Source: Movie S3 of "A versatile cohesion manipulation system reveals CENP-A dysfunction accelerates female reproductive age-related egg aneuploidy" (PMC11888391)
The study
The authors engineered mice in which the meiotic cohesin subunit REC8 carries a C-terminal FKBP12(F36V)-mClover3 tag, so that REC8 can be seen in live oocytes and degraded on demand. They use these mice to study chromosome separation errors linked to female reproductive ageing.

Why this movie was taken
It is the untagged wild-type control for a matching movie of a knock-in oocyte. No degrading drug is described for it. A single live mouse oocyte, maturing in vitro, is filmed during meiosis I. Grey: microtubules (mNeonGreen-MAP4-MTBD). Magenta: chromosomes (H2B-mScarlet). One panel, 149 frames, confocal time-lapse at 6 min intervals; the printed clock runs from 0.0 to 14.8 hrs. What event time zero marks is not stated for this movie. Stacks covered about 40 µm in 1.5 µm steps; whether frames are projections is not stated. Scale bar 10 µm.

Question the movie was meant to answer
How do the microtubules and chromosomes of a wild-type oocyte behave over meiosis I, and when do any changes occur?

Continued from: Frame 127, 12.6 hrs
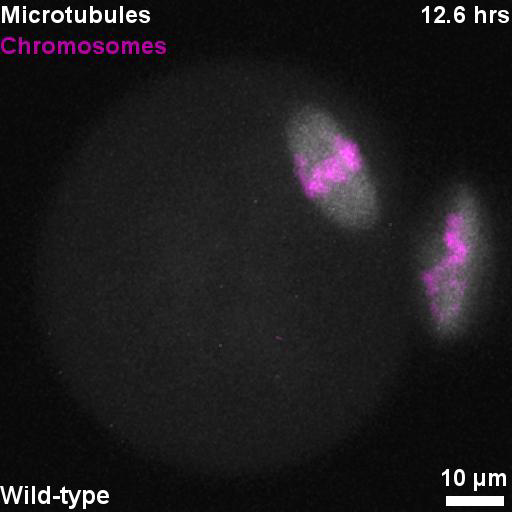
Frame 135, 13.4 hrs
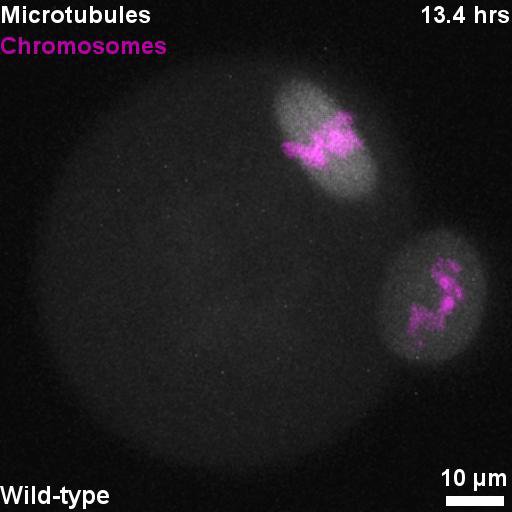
The polar body abruptly loses its microtubule array, while the egg keeps its meiosis II spindle. The array stretches from about 27 to 37 µm with sharply tapered tips by 13.3 hrs, then disappears within six minutes. MAP4-MTBD now fills a rounder polar body, about 19 by 23 µm, so the microtubules probably depolymerised and the stretched cell relaxed; a view change alone wouldn't make the probe so even. Calcium entry or early degeneration could trigger this, but the retained probe argues against rupture so far. Polar-body H2B becomes looser and dimmer, though still clumped.

The egg's spindle stays near 24 µm through this collapse, strengthening the case that the two cytoplasms are separated. It shifts about 5 µm around the cortex, away from the polar body.

The egg's chromosomes remain a ragged band, briefly opening around a gap at 13.3 hrs, perhaps through tilt. Alignment hasn't clearly improved since 12.6 hrs. Sisters form no separate sets, consistent with protected centromeric REC8 holding them near metaphase II.

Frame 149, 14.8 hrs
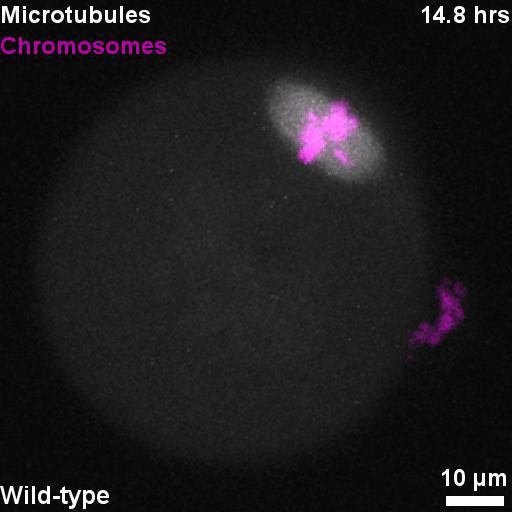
The first polar body swells and then probably bursts, while the egg keeps its meiosis II spindle. From 13.4 to 13.7 hrs the polar body rounds up from about 17 by 23 to 22 by 25 µm while its MAP4-MTBD dims by about 15%. It then loses essentially all of the probe within six minutes, by 13.8 hrs. Its H2B dims but stays as a clump that barely changes shape to 14.8 hrs. Swelling with dilution before sudden loss fits water entry and membrane rupture, with a soluble probe leaking out while histone stays bound to DNA. The microtubule collapse I saw at 13.4 hrs was therefore more likely early degeneration, common in mouse polar bodies, than relaxation. The egg's cytoplasmic MAP4-MTBD doesn't fall, the best evidence yet that abscission or a sealed bridge had separated the cells.

The egg's spindle stays about 24 µm long and swings roughly 17°, ending nearly parallel to the cortex. Its chromosomes spread from about 6 to nearly 8 µm along the axis by 13.9 hrs, regroup by 14.3 hrs, and leave one H2B body off the band at 14.8 hrs, so alignment remains imperfect or the plate is tilting. Sisters form no separate sets, consistent with the metaphase II arrest that EMI2 imposes by restraining APC/C until fertilisation.

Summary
A mouse oocyte without centrioles builds its spindle around its chromosomes, holds homologues together with REC8 cohesin until the checkpoint allows cleavage, then divides unequally. This is known from other work; here only microtubules and chromatin are seen. A probe-poor nuclear zone disappeared by 1.0 hrs, chromosomes became condensed bodies and the first MAP4-MTBD mass formed between 0.9 and 1.2 hrs as microtubule foci moved in from the cytoplasm, and the bivalents dispersed by 1.9 hrs. For about six hours the microtubule mass was reworked without a recognisable side-on spindle, while bivalent shuffling slowly declined. A bipolar spindle was clear by 9.0 hrs, and bivalents held a face-on plate at 9.4–9.8 hrs. The array had by then moved from near the cell centre to near the cortex, by spindle migration, oocyte rolling or both. Homologues split between 10.1 and 10.2 hrs, two sets were clear by 10.3 hrs, and one was extruded. The neck constricted late, between 11.2 and 11.4 hrs. A meiosis II spindle stood beside the inner set by 11.7 hrs, chromosomes drew into a band by 12.5 hrs, and sisters had not separated by 14.8 hrs. The polar body lost its microtubules near 13.4 hrs, swelled, and probably burst between 13.7 and 13.8 hrs.

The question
The movie answers most of this clearly. In this wild-type oocyte, condensation and first microtubule assembly (0.9–1.2 hrs), anaphase I onset (by 10.2 hrs), neck constriction (11.2–11.4 hrs) and meiosis II spindle formation (by 11.7 hrs) are well dated. Anaphase therefore begins about nine hours after condensation, and the one lagging body rejoins its set by 10.4 hrs. The matching knock-in oocyte is close to this: it condenses near 1.5 hrs and splits between 10.7 and 10.8 hrs. The movie only partly answers when bipolarity, alignment and migration begin: face-on views at 7.9 and 9.4 hrs hide the poles, part of the chromosomes leaves the imaged depth from about 8.4 to 9.2 hrs, and rolling can mimic migration. Envelope breakdown is inferred from the lost nuclear zone, and clock zero is undefined. One oocyte of each kind cannot give normal variation, and REC8 itself is not visible.

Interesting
1. The polar body assembles a lens-shaped microtubule array by 11.7 hrs, stretches it to about 37 µm, then loses it within six minutes near 13.4 hrs; the cell swells and about 20 minutes later empties, while the egg's spindle persists. The knock-in's polar body also draws its array into a long taper but keeps it to 14.8 hrs, so stretching alone need not lead to collapse. I am confident of the collapse and the swelling, less of their cause. Imaging calcium, a membrane-integrity dye and CDK1 activity in both cells would test this.

2. The egg replaces its fading midzone with a meiosis II spindle in about 18 minutes, perhaps reusing released tubulin. The timing is firm; reuse is a guess. Photoactivating midzone tubulin at 11.4 hrs would show whether it enters the new spindle.

3. Meiosis II chromosomes still form a ragged band at 14.8 hrs, with one H2B body off it, over two hours after congressing. The knock-in egg, seen side-on, has a narrower plate at 13.9–14.3 hrs. The difference could mean unstable attachments, ongoing correction, or just tilt; I am unsure. Three-dimensional kinetochore tracking and cold-stable microtubule staining, in several eggs, could separate these.

